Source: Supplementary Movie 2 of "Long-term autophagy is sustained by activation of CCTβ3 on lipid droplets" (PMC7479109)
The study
The authors ask where the phospholipid for autophagic membranes comes from in cells starved for short or long periods. They examine phosphatidylcholine synthesis, isoforms of its rate-limiting enzyme CCT, and lipid droplets, mainly in mouse embryo fibroblasts (MEFs).

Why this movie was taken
It is live fluorescence imaging of MEFs expressing GFP-LC3, kept for 36 h in amino acid-free, serum-free starvation medium (EBSS). Green is GFP-LC3, which marks isolation membranes and autophagosomes; magenta is lipid droplets, stained with a lipid dye (probably LipidTox Red; the dye is not stated for this movie). No CCT overexpression or knockdown is mentioned for this movie. It is a single merged panel showing a small, magnified region, 50 frames. The methods give one image every 30 s for live imaging, so about 25 min if every frame is included. No clock or scale bar is visible in the frames supplied.

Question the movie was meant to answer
In long-starved cells, where are GFP-LC3 structures relative to lipid droplets, and how do both change over time?

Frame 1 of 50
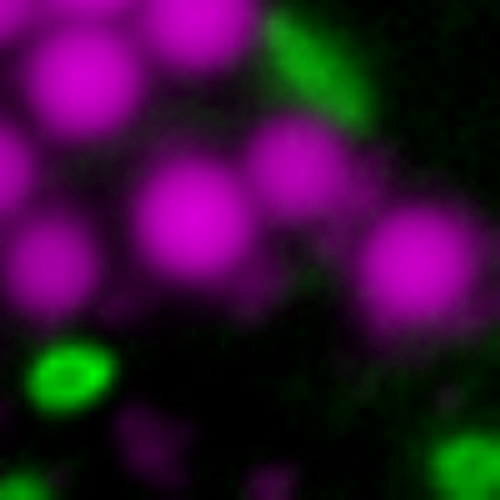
After 36 h without amino acids or serum, these fibroblasts still carry autophagic membranes alongside a large store of neutral lipid. Starvation normally releases autophagy from mTORC1 inhibition: an isolation membrane grows, largely from ER-supplied phospholipid, and closes around cytoplasm as an autophagosome that then fuses with lysosomes. LC3 conjugated to phosphatidylethanolamine marks these membranes, although much of their bulk is phosphatidylcholine, whose synthesis is limited by CCT. Lipid droplets hold triacylglycerol inside a phospholipid monolayer. In other starved cells, fatty acids freed by autophagy are re-esterified into droplets, and droplet lipid can in turn be hydrolysed for fuel or membrane synthesis.

Here the droplets form a cluster of rounded bodies, with fainter ones probably out of focus. An elongated GFP-LC3 structure lies against the cluster's edge, touching or nearly touching one droplet. It could be an extending isolation membrane or an autophagosome seen obliquely. A separate oval has a GFP-LC3 rim and a dimmer centre without obvious lipid dye, as expected of an autophagosome carrying non-droplet cargo. Two more GFP-LC3 bodies, only partly in view, also lie away from the cluster, so not every autophagic structure sits on a droplet. No droplet is clearly enclosed by GFP-LC3, so lipophagy is not evident. One frame cannot distinguish lasting contact from chance proximity in crowded cytoplasm; the movie can test whether the association persists and whether either partner grows or shrinks.

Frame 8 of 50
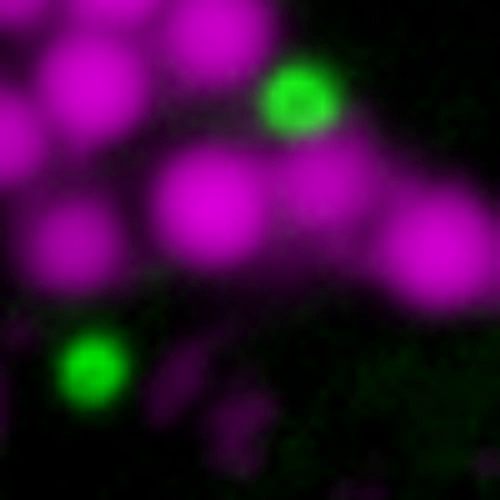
The isolation membrane beside the droplets has probably bent and closed into an autophagosome. Its flat GFP-LC3 profile folds and reaches into the gap between droplets as a dim, hooked sheet by frame 3. In frame 4 a compact, still blurred body occupies the same niche, and by frame 8 it has a rim around a dimmer centre. Its total GFP-LC3 stays roughly constant while the profile shortens and brightens, as expected if the same LC3-bearing membrane is repacked rather than replaced by a newcomer. That makes an isolation membrane the better reading of the elongated structure than an obliquely viewed autophagosome. The sphere is roughly half as wide as the sheet was long, which fits a disc curling into a double-membraned sphere with little added membrane. The collapse takes one 30 s step, so closure itself is not resolved, and light microscopy cannot confirm sealing.

The new body touches the upper droplet until frame 7, then swings across to touch the droplet beneath it in frame 8, without enclosing either. The droplets jostle but do not clearly shrink, so lipid transfer remains untested. The separate autophagosome rounds up, perhaps by relaxing or turning.

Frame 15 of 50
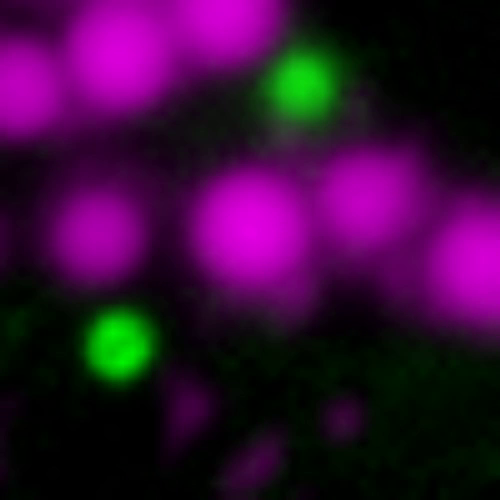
The new autophagosome loosens from the droplet beneath it, so this contact looks like a temporary association rather than a fixed attachment. It touches that droplet through about frame 11, while standing up to half its own diameter clear of the upper droplet it had touched earlier. A gap then opens beneath it, clearest in frames 14 and 15, as the droplets shift apart and it drifts back toward the upper droplet without reaching it. By frame 15 it touches neither. Motor-driven transport or cytoplasmic flow could separate them, and the movie cannot tell which.

Its GFP-LC3 rim gives way to a smaller, dimmer, filled spot. In other cells, ATG4 strips LC3 from the outer membrane and lysosomal acid quenches GFP inside, but the rim also fades in frame 9 and returns in frame 10, and the body is brightest in frame 12, so a focus shift is at least as likely. The separate autophagosome keeps its size, brightness and rim, with no sign of maturation, while moving nearer the droplets after frame 13. Neither engulfs a droplet, and the droplets do not measurably shrink.

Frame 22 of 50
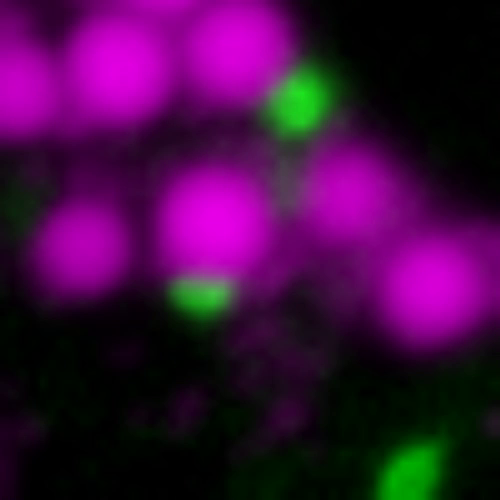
A new autophagic membrane is probably assembling on the underside of the large central droplet. GFP-LC3 there is only a faint haze in frame 17, a small patch in frame 18, and brighter in every frame until frame 22, when it is a compact cap with its flat side pressed to the droplet. Its signal roughly triples in 2 min while it keeps its place on the droplet. LC3 recruitment to an expanding isolation membrane would brighten it in this steady way, although a membrane drifting into focus could look similar. The droplet does not visibly shrink, so nearby growth does not yet show lipid supply.

A second, fainter and more blurred GFP-LC3 patch shifts along the cleft between the central droplet and its neighbour from frame 18. It does not brighten like the cap and may be an out-of-focus autophagic body.

The separate autophagosome moves away from the droplets in frame 18, reverses to reach the small droplet beside the central one in frame 19, and is gone in frame 20. It did not simply become the cap, because the patch was already present beside it. So abrupt a loss at full brightness suggests it left the focal plane, though fusion is possible. The upper autophagosome again abuts the upper droplet from about frame 20 and is bright in frame 22, which argues against the quenching considered earlier.

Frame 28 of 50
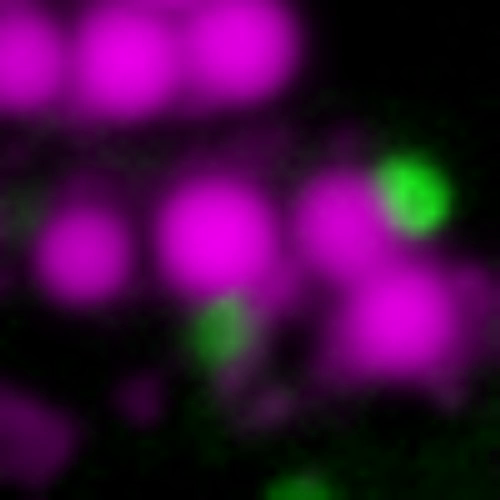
The upper autophagosome trades one droplet neighbour for another, so its contacts are transient even though it stays within the cluster. It sits against the upper droplet through about frame 24, is clear of it in frames 25 and 26, then within one frame moves more than a droplet's width to the outer side of another, where it remains in frame 28. A short motor-driven run is a plausible cause, since slow drift rarely gives such a jump, but cell movement could contribute. It looks larger and brighter from frame 25, just as the faint GFP-LC3 patch in the cleft below runs into it and then vanishes by frame 26. The two could have merged, but a return to focus explains the clearer rim as well. The persistent GFP signal argues against acidification.

The cap below the central droplet becomes notched, with its concave side toward the droplet in frames 23 and 24, then a small rounded body by frame 25 as it bulges away from the droplet surface. Its GFP-LC3 stops rising by frame 24. This fits an isolation membrane that has finished expanding and is curling up, probably toward closure, though rotation could look similar. It then dims and blurs while staying beside the droplet, so defocus or LC3 loss are both possible. The droplet does not visibly shrink and shows no bite, so neither lipophagy nor lipid supply is demonstrated.

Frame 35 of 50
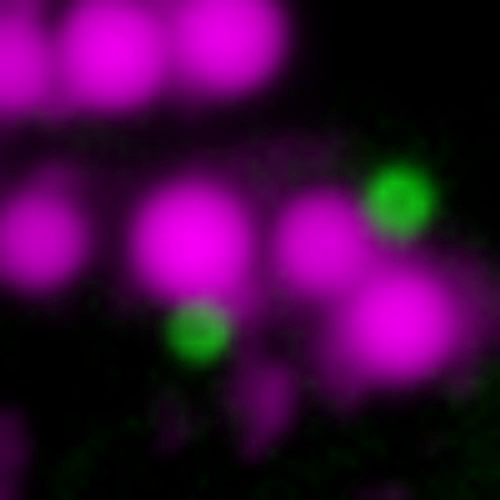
The membrane beneath the central droplet now looks like an autophagosome that has finished forming in place. It is blurred in frames 28 to 30, then sharp and round from frame 31, with a faint rim by frame 35. Its GFP-LC3 recovers within about a minute and then holds steady, so the earlier dimming was probably defocus rather than LC3 loss. About 7 min separate the first haze in frame 17 from the sharp sphere. In other starved cells a phagophore is still open and only slightly bent 4 min 45 s after its first ATG13 spot appears [PMC9562894], so this is a plausible pace, though the starting markers differ and sealing cannot be seen here.

It stays close beneath its droplet as that droplet shifts sideways. The upper autophagosome rounds up and likewise stays on its droplet as that droplet moves, while the lower member of the droplet pair ends almost where it began. Contacts can therefore last minutes, perhaps through tethering, although crowding could also hold them. By contrast, a third GFP-LC3 body, away from the droplets, travels quickly and is lost by frame 31. The upper autophagosome has become dimmer than in frame 26 while remaining compact, so slow LC3 loss or axial drift is possible. Neither droplet in contact shrinks measurably or is engulfed.

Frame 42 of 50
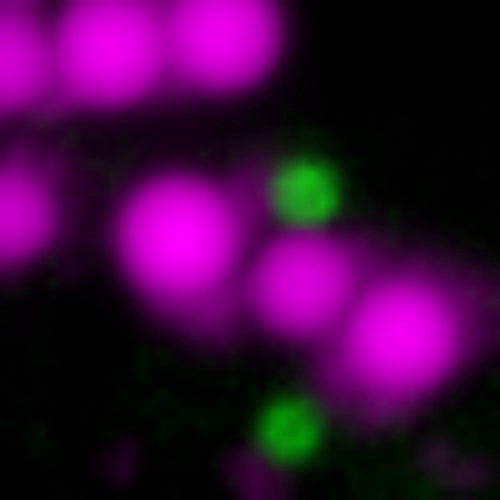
The autophagosome that formed beneath the central droplet now leaves it, so contact with its probable birthplace can end once the organelle is finished. It still touches the droplet in frame 36, slips around its edge in frame 37, and is well clear by frame 38, about 8 min after the cap stage. Its GFP-LC3 is unchanged across that step, which supports it being the same body. It drifts slowly through frame 40, then jumps nearly a droplet's width by frame 41, remaining near faint, probably out-of-focus lipid bodies. In other cells, completed autophagosomes recruit microtubule motors and travel toward lysosomes, which could explain this stop-and-go movement. However, the neighbouring droplet pair shifts about half as far in that same step, so a local cytoplasmic displacement may contribute; the central droplet barely moves.

The upper autophagosome stays beside its droplet as that droplet shifts, moving around its surface from the outer flank toward the central droplet's side. Such sliding or rolling suggests a mobile attachment, or simple crowding. The lower autophagosome keeps its signal throughout. The upper one remains distinct but is clearly dimmer than when it first reached this droplet. Loss that gradual does not look like sudden acid quenching, though slow LC3 release, partial acidification or a focus change could produce it. Neither droplet measurably shrinks.

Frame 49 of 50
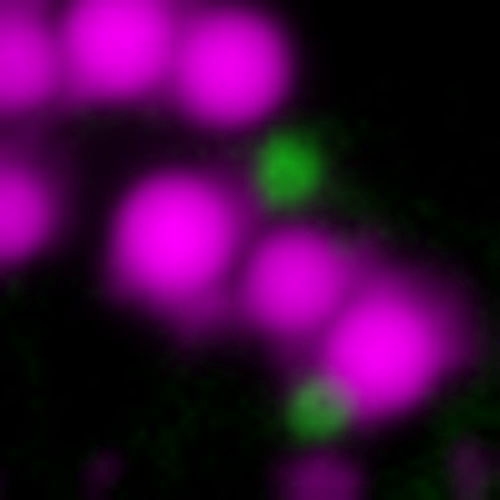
The departing autophagosome returns to the droplets, so its exit was not final. If it is the same body, it jumps back nearly a droplet's width by frame 43, landing between the central droplet and its neighbour. It then passes beneath that neighbour and down the flank of the next droplet by frame 49. Reversals like this fit motors pulling in opposing directions plus brief, weak adhesion, though crowding or cytoplasmic flow could also produce them. Its GFP-LC3 dims where it overlaps lipid dye in frames 44 to 48, but a rim persists or returns, so it is probably passing above or below the droplets rather than enclosing lipid.

The upper autophagosome holds its droplet through frame 47, blurs into the gap between the upper and central droplets in frame 48, and is compact again in frame 49, now slightly detached. Recovery of most of its signal within about 30 s indicates movement or defocus, not acid quenching. The droplets still do not measurably shrink, so the movie supports repeated contact, not lipid transfer.

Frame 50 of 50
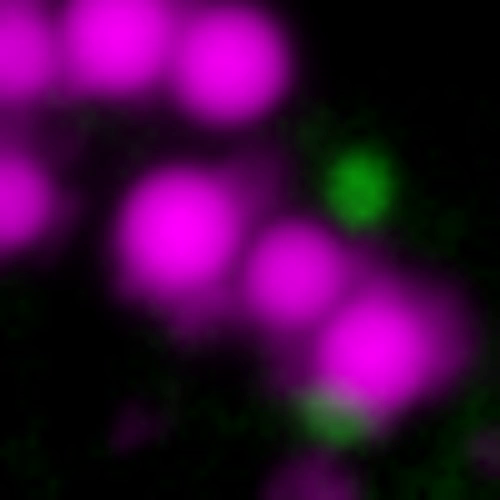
The upper autophagosome moves again but stays near its droplet. In one 30 s step it travels slightly more than its own diameter, from above the middle droplet to its outer shoulder, keeping roughly the same small separation. The droplets shift far less, so bulk cytoplasmic flow is an unlikely sole cause; a short motor-driven run or movement around a loosely associated droplet is plausible. It becomes slightly elongated and still carries GFP-LC3, although at about half its brightest level. Complete acid quenching has therefore not occurred, but slow LC3 loss cannot be separated from a change of focus.

The lower autophagosome changes from a rimmed sphere to a dim, flattened band against the underside of its droplet. Because this happens within one frame, it more likely reflects tilting, defocus or partial overlap than reopening or lipid engulfment.

Over the movie, autophagic membranes probably formed beside droplets and repeatedly left and regained contact. Droplets neither shrank measurably nor were clearly enclosed, so this supports close, dynamic association; whether droplet lipid feeds membrane growth needs lipid tracing or enzyme perturbation.

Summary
After 36 h of starvation, these fibroblasts still make autophagic membranes among abundant lipid droplets. In general, isolation membranes expand with phospholipid and LC3 conjugation, then close around cargo; droplets store triacylglycerol that can supply fatty acids. Assuming 30 s per frame, an elongated GFP-LC3 membrane beside the upper droplets probably curled into a compact autophagosome by about 1.5 min, with little change in its total GFP-LC3. It later changed neighbours, reaching the outer side of another droplet at 13 min and remaining near it, with changing contact, until 24.5 min. A second membrane appeared beneath the central droplet at 8 to 8.5 min, brightened steadily into a cap by 10.5 min, stopped gaining GFP-LC3 by about 11.5 min and was a sharp sphere by 15 min. It was clear of that droplet by 18.5 min, jumped again at 20 min, then apparently returned to the cluster at 21 min and lay beneath another droplet at the end. A separate autophagosome disappeared between 9 and 9.5 min, by defocus or fusion. The followed droplets kept their size and none was clearly engulfed.

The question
The movie answers this partly. GFP-LC3 structures often lie directly beside lipid droplets, and some probably take shape there: the sheet-to-sphere change in frames 1–8 and the haze-to-cap-to-sphere sequence in frames 17–35 are the best evidence. Other GFP-LC3 bodies pass through the region away from droplets. The contacts are dynamic, with a first switch of neighbour in frames 7–8, loosening in frames 12–15, exchange of droplets in frames 24–27, departure in frames 37–42 and apparent return in frames 43–49. The droplets jostle and rearrange but do not measurably shrink: their diameters vary by a few per cent at most. A small lipid contribution would not be seen this way, because an autophagosome needs little membrane compared with a droplet's store. One small region without a control cannot show that contacts exceed chance, and a single optical plane cannot prove membrane contact. Lipid transfer, its direction and any role of CCT remain untested. In other mammalian cells the droplet lipase PNPLA5 is needed for optimal autophagy initiation, although effects of droplet perturbation could be indirect [PMC9954227].

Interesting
First, the autophagosomes slide around droplets and reverse direction. This could reflect weak tethers competing with microtubule motors, or crowding. My confidence is moderate for the movement and low for the cause. Three-dimensional imaging with a microtubule marker, nocodazole or dynein inhibition would help, with tracks compared against randomised positions.

Second, the two autophagosomes age differently. The upper one, if it is one body throughout, stays visible for about 23 min but loses roughly 40% of its GFP-LC3 between frames 25 and 47, while the lower one loses only about 10% between frames 25 and 42. Bleaching should affect both, so slow LC3 release by ATG4, partial acidification or axial drift of the upper body are candidates; its signal also dipped and recovered earlier, which favours drift. Confidence is moderate for the difference and low for the cause. Tandem mCherry-GFP-LC3 with a lysosome marker in three dimensions, compared after short and long starvation, would test it.

Third, the lipid-dye signal rises by roughly a fifth in all the followed droplets, not only the central one, without clear enlargement. So uniform a rise points to continued dye uptake or display scaling rather than new triacylglycerol in particular droplets; confidence in a biological change is low. Calibrated volume imaging, labelled fatty acids and DGAT inhibition could separate these.

